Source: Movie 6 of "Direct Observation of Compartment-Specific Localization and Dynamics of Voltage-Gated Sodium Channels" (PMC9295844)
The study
The authors tag two related brain sodium channels, Nav1.2 and Nav1.6, and image where each sits and how it moves in cultured hippocampal neurons (from newborn rats or mice; the species here is not stated) and in mouse brain.

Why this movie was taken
It shows the live pulse-chase single-molecule assay. Channels carry a HaloTag (described as knocked in at the C terminus; the paper also mentions overexpression, and the caption does not say which is used here). Top row: Nav1.2; bottom row: Nav1.6. Left: JF646 dye, which blocks pre-existing channels and gives the general labelling profile; the methods describe it as one snapshot taken before tracking. Right: JF549 dye, added briefly afterwards to label newly made channels sparsely, so that single molecules can be tracked. Signal is dark on a light background. "AIS" marks the axon initial segment. TIRF/HILO illumination, 100 ms per frame, 37°C; 250 frames, clock 0.0 to 24.9 s. Scale bar 10 µm.

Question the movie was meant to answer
Where are the labelled channel molecules in each neuron, and how does each one behave over time?

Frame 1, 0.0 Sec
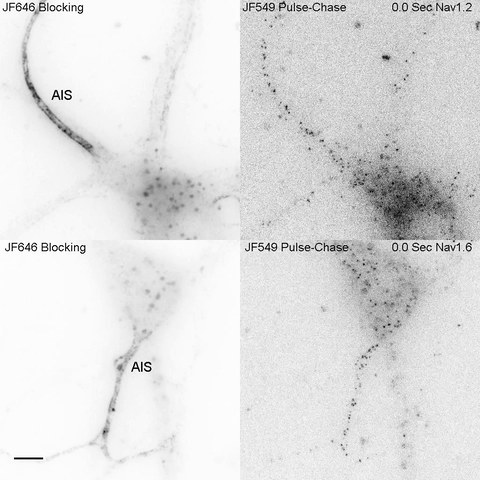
Each neuron is maintaining the membrane domain where it starts its action potentials, the axon initial segment (AIS), while new sodium channels join the existing population. In other work, ankyrin-G, tied to the spectrin-actin skeleton, anchors Nav1.2 and Nav1.6 there, and the resulting channel density lowers the spike threshold. New channels are made in the soma and must reach the AIS by vesicle transport, by diffusion and capture in the membrane, or both.

The JF646 snapshot shows the older pool. Nav1.2 fills the AIS densely, darker along its edges as expected for surface membrane, and drops sharply toward the soma; dendrites are faint. Nav1.6 also favours the AIS, though contrast between cells cannot be read as abundance. Larger round somatic spots are probably channels in intracellular compartments, perhaps endosomes or lysosomes.

JF549 marks the sparse, newer pool. Separate puncta, probably single channels or small groups, already line both initial segments, so some new channels have apparently arrived, barring incompletely blocked older ones. Many others occupy both somata, over a haze in Nav1.2 that is probably out-of-focus intracellular channel or free dye, and a few lie in dendrites. The recording now tests which puncta are anchored, diffusing or carried; one frame cannot say.

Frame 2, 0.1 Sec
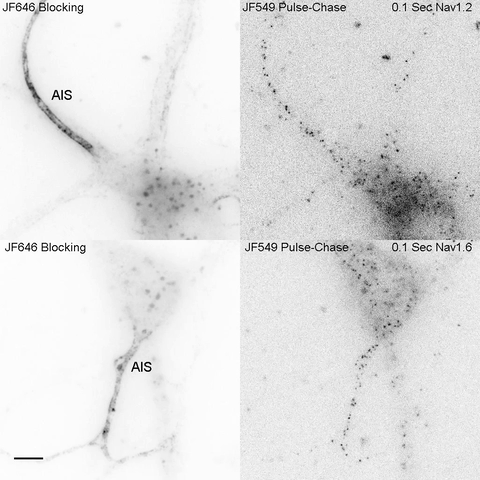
New channels in both initial segments hold their positions over this first 100 ms: the same Nav1.2 and Nav1.6 puncta line each AIS, with no clear step along the axon. That fits channels tethered through ankyrin-G, but it is weak evidence. A typical slow membrane protein (about 0.1 µm²/s) would diffuse only about 0.2 µm in this time, and motor cargo at 1 µm/s would travel 0.1 µm, both too little to see here. Most dendritic puncta also persist, so staying put this briefly does not set the AIS apart.

In the Nav1.2 soma several faint spots no longer match one to one, while the stronger ones remain. The diffuse haze is unchanged relative to the cell-free background, because the whole field dims together between these frames, so no somatic channel loss can be read from it. Blinking, diffusion or movement out of the focal layer could explain the faint spots. The Nav1.6 soma keeps nearly the same pattern.

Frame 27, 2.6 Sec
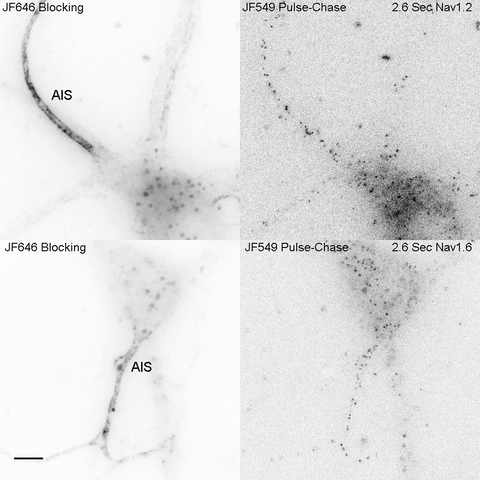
New channels are split between those held in the initial segments and a few Nav1.2 puncta that are being carried. Over 2.5 s a membrane protein at 0.1 µm²/s would wander roughly 1 µm, yet most Nav1.2 and Nav1.6 puncta along each AIS stay within about their own width, which strengthens the case for tethering, probably through ankyrin-G.

The moving puncta behave differently. In the thin side process, one Nav1.2 punctum runs toward the soma at about 4 µm/s, passes neighbours that stay put, and has covered about 9 µm by 2.6 s. Another starts about 5 µm on the soma side of the dense AIS and heads toward it at 1 to 2 µm/s. Such straight, persistent motion is too fast for diffusion and points to motor-driven vesicles on microtubules.

Puncta in the proximal dendrite, and many in both somata, rearrange too much to be followed, consistent with diffusion or vesicle movement, with bleaching and blinking contributing. Some dendritic puncta hold, so mobility there is mixed.

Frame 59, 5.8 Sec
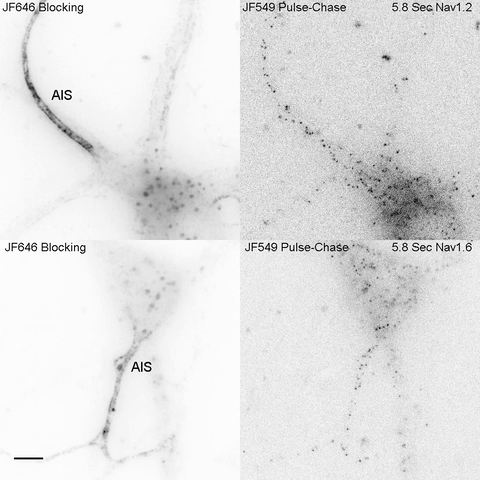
Transport now brings a new Nav1.2 punctum into the initial segment and moves others along it, past channels that stay anchored. The punctum that set out from the soma side crosses the proximal border of the dense AIS at about 4 s, still heading distally at roughly 1.2 to 1.5 µm/s. A second leaves the mid-AIS cluster at about 3.5 s and has gone about 5 µm toward the distal axon by 5.8 s. In the side process, the fast punctum reaches the soma end by about 4.9 s. These steady one-way runs are best explained by vesicles driven by microtubule motors.

Most other puncta in both segments remain within roughly 0.5 µm of their places, where free diffusion at 0.1 µm²/s would spread them about 1.1 µm along the axon, so tethering remains likely. In the distal half of the Nav1.6 AIS, several disappear in one abrupt step with no displaced partner, so bleaching is likelier than escape. No directed run is visible in the Nav1.6 AIS.

Where the Nav1.6 soma narrows, several puncta line up in a short row from about 4.2 s, perhaps membrane channels held together or vesicles paused on a track.

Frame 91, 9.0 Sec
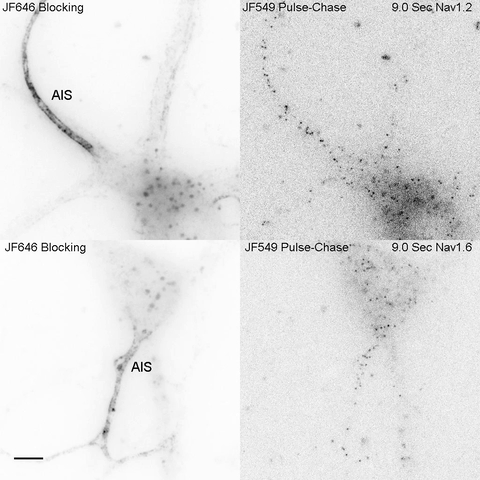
Nav1.2 cargo keeps moving through an initial segment whose resident channels stay in place. The punctum that entered the AIS advances about 4 µm between 5.8 and 9.0 s. The one that left the mid-AIS cluster slows and stops beside a fixed bright site, about 8 µm farther along the axon, at about 8 s. A third runs distally at about 3 µm/s and vanishes at 7.0 s just short of the cluster. Runs broken by pauses are typical of vesicles on microtubules. In the side process, one punctum moves a few micrometres away from the soma between 7 and 9 s, so traffic there runs both ways.

Most other Nav1.2 puncta along the AIS, and Nav1.6 puncta in its proximal part, stay near their sites, where free diffusion at 0.1 µm²/s would give about 1.3 µm of axial spread. The distal half of the Nav1.6 AIS has lost most of its starting puncta, mainly in abrupt steps, so bleaching is likelier than removal, and no Nav1.6 run is visible in the AIS.

In the Nav1.2 proximal dendrite, puncta near the soma keep rearranging. The row at the Nav1.6 somatic neck partly reshuffles while its end spots hold.

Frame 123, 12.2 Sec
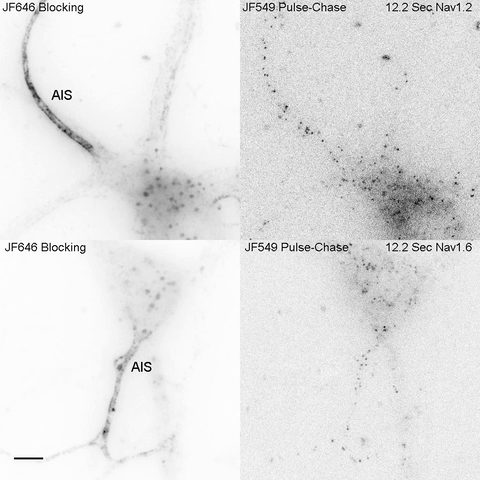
The Nav1.2 punctum that entered the initial segment from the soma side reaches the mid-AIS cluster at about 11.4 s and stops there. It has covered about 14 µm at a mean 1.2 µm/s, ten times or more what diffusion at 0.1 µm²/s would cover directionally. After it merges with the cluster it cannot be told apart, so it may have paused, delivered channels or been captured. A fainter punctum in the distal AIS also steps distally, then disappears at about 12.1 s. The cargo stopped at the more distal bright site stays there through this interval.

Most other Nav1.2 puncta, and Nav1.6 puncta in the proximal AIS, keep their sites, where free diffusion would give about 1.6 µm of axial spread. Nav1.6 still shows no run within the AIS, but in a branch just beyond it one punctum moves about 4 µm toward the AIS.

At the Nav1.6 somatic neck, the spaced row gives way to a tighter group, so those channels or vesicles are probably only transiently held. Nav1.2 puncta at the dendrite base rearrange again.

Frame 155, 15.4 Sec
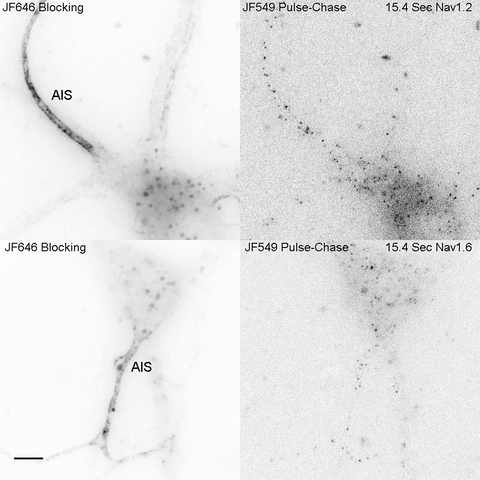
Nav1.2 cargo that had paused in the initial segment starts moving again, while resident channels stay fixed. From about 12.7 s a punctum leaves the distal bright site where an earlier one had stopped, probably the same one, and travels about 5 µm farther along the axon by 15.4 s. This cargo passes through the AIS instead of being captured at its first stop. Other Nav1.2 puncta and the compact mid-AIS cluster keep their sites, where free diffusion at 0.1 µm²/s would give about 1.8 µm of axial spread.

In the thin Nav1.2 side process, a punctum completes a run of about 7 µm toward the soma by about 14 s and then holds, so it was carried there and stopped.

Nav1.6 shows no run inside the AIS, although in the branch just beyond it one punctum continues toward the AIS. The tight group at the Nav1.6 somatic neck breaks up. One member slides 2 to 3 µm toward the axon between about 13.0 and 14.0 s, stops beside a held punctum at the axon's entrance, and vanishes by 15.4 s without a visible run into the AIS. The Nav1.2 dendrite base reshuffles while some puncta farther out stay put.

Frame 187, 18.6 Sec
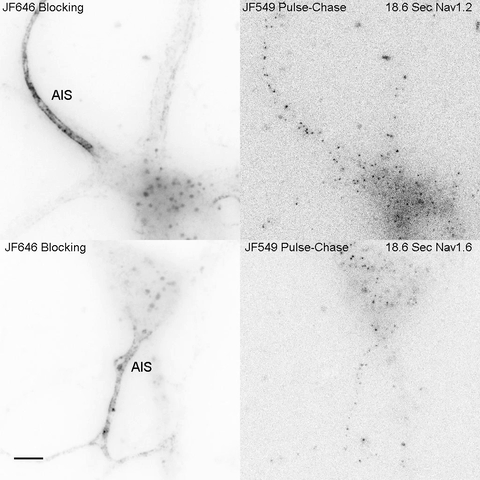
Traffic through the Nav1.2 initial segment now runs both ways past its fixed channels. The distally moving punctum pauses beside a resident one from about 16 to 17.5 s, then moves on. At the distal end, a punctum comes in from the axon side at about 15.5 s and shifts a few micrometres toward the soma before wavering there. Opposite directions and pauses suggest vesicles handled by both kinesin and dynein, though no motor is labelled here. The mid-AIS cluster and most other puncta keep their sites within small local shifts, where free diffusion at 0.1 µm²/s would by now give about 1.9 µm of axial spread.

Nav1.6 supplies less evidence as its puncta disappear: the proximal group thins and dims, and some branch puncta vanish in abrupt steps, as bleaching would produce.

In the Nav1.2 dendrite, a site at its base that had dimmed by about 15 s is occupied again from 16.5 s, and from 17.8 s a faint punctum farther out starts running away from the soma. A short row along the somatic edge opposite the AIS forms, then weakens by 18.6 s. Nav1.6 puncta gather into a string in the soma. The side-process punctum has shifted about 1 µm without leaving.

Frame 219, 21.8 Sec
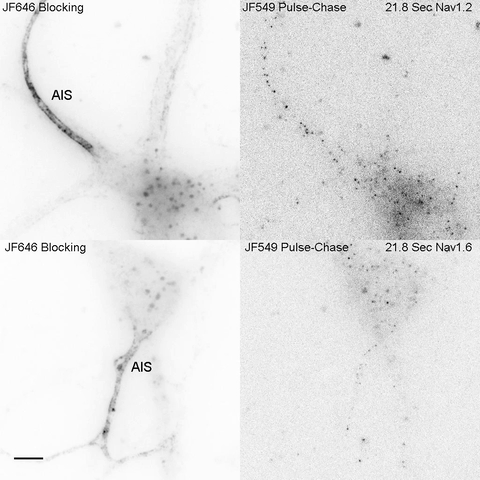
Nav1.2 channels are held in the initial segment while transport continues there and in the dendrite of the same neuron. The mid-AIS cluster and the single puncta distal to it keep their sites at 21.8 s, when free diffusion at 0.1 µm²/s would give about 2.1 µm of axial spread. Meanwhile the punctum at the distal end of the AIS runs about 7 µm toward the soma, and the distally moving one creeps on another 2 µm. In the dendrite, a faint punctum travels steadily outward at nearly 3 µm/s, passing one that stays near its place, so Nav1.2 is also carried into dendrites.

Some dendritic puncta fade, including the one at the base, which holds until about 21.6 s and is weak by 21.8 s, whereas another near the base stays. Retention in the dendrite is therefore mixed, from seconds to longer.

Nav1.6 puncta dim further in the proximal AIS, yet one in the distal AIS and some in the branches persist in place, and no run is visible inside the AIS. The Nav1.6 somatic string loosens, and the prominent punctum at the somatic neck drops out abruptly at about 20.4 s, probably by bleaching.

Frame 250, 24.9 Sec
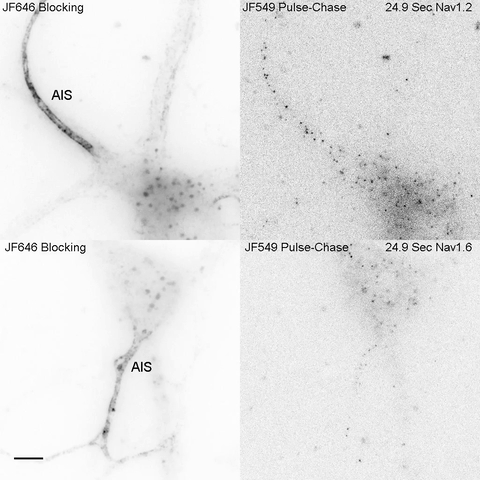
The Nav1.2 initial segment ends the recording with most of its new channels fixed and a few still travelling through it. Over the whole 24.9 s, well-isolated puncta shift less than about 0.5 µm, where free diffusion at 0.1 µm²/s would give about 2.2 µm of axial spread. Their effective diffusion is about 0.001 µm²/s or less, close to the 0.0007 µm²/s measured for Nav1.6 in the AIS of young neurons (PMC4398423). The distally moving punctum slows beside a resident one. One punctum appears just proximal to the mid-AIS cluster at about 22.1 s and stays, with no traceable approach, so blinking or arrival from outside the focal layer could explain it.

Outside the AIS, the outward run in the dendrite reaches about 19 µm in 7 s, while a punctum near the dendrite base holds throughout. Between AIS and soma, a row assembles by 23.9 s and loosens by 24.9 s.

Nav1.6 keeps one prominent distal AIS punctum, one in a branch beyond and a faint proximal group, all in place. Both channels appear stably held in the AIS, probably by ankyrin-G. Motor-driven transport into and along it was visible only for Nav1.2, and whether that cargo joined the surface remains unknown.

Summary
Neurons concentrate sodium channels at the axon initial segment (AIS), where action potentials usually start. Work elsewhere shows that ankyrin-G anchors them there. The JF646 snapshot shows the older pools of both channels enriched in the AIS. At 0.0 s, sparse JF549 puncta, probably newer channels, lie in the AIS, soma and other processes.

Most puncta in both initial segments stay put. Isolated Nav1.2 puncta shift less than about 0.5 µm in 24.9 s, where free diffusion at 0.1 µm²/s would give about 2.2 µm, so they are probably tethered. Nav1.6 puncta also hold, but those in the distal half of the AIS mostly vanish within 9 s and the proximal group thins later. Many losses are abrupt, so bleaching probably explains most of them.

A minority of Nav1.2 puncta travel in straight runs at about 1 to 4 µm/s, as motor-driven vesicles would. One enters the AIS from the soma side at about 4 s and reaches the mid-AIS cluster by 11.4 s. Another leaves that cluster at about 3.5 s and, if it is the same one throughout, covers about 22 µm distally with pauses. Others run in the side process and dendrite, and one moves somaward in the distal AIS. No run is visible inside the Nav1.6 AIS.

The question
Location is clear at 0.0 s: the older pools favour the AIS, while sparse newer molecules occupy the AIS, soma and other processes.

Behaviour falls into three classes. Anchored puncta dominate both initial segments; their effective diffusion, about 0.001 µm²/s or less for most isolated ones, is close to the 0.0007 µm²/s measured for Nav1.6 in the AIS elsewhere (PMC4398423). Carried puncta are seen for Nav1.2 in the AIS, side process and dendrite, and for Nav1.6 in a branch beyond the AIS, where one moves somaward between about 9 and 18.6 s. Loosely held or rearranging puncta fill the somata and dendrite bases, where most identities cannot be linked.

The movie therefore shows transport of Nav1.2 into and along the AIS, but not whether that cargo fuses with the membrane. The motor, the vesicle and ankyrin-G are inferred. One neuron per channel, with faster loss of Nav1.6 signal in the distal AIS, does not allow their mobilities to be ranked.

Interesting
1. At least four Nav1.2 puncta run distally through the AIS, and none is seen in the Nav1.6 AIS. Nav1.2 carriers may pass through toward the distal axon more often, while Nav1.6 is captured sooner. The runs are certain; the difference between channels is a guess from one neuron each. Test: count runs per AIS in many neurons with matched labelling, and follow the carriers into the distal axon.

2. A mid-AIS cluster of Nav1.2 puncta receives one carrier at 11.4 s and loses another at about 3.5 s, while some members stay throughout. It may be a stopping place or insertion site for vesicles. The arrival and departure are sure; insertion is a guess. Test: record with a pH-sensitive tag, and image ankyrin-G and microtubules at the same spot.

3. New Nav1.2 puncta occupy the region between soma and AIS, where the older pool drops sharply, and at least two there hold within about 0.5 µm from 0.0 to 24.9 s. Anchors may extend beyond the dense domain, or these may be stalled vesicles. I am sure of the location and unsure of the function. Test: track surface-only labels across this border for minutes, with and without ankyrin-G binding.

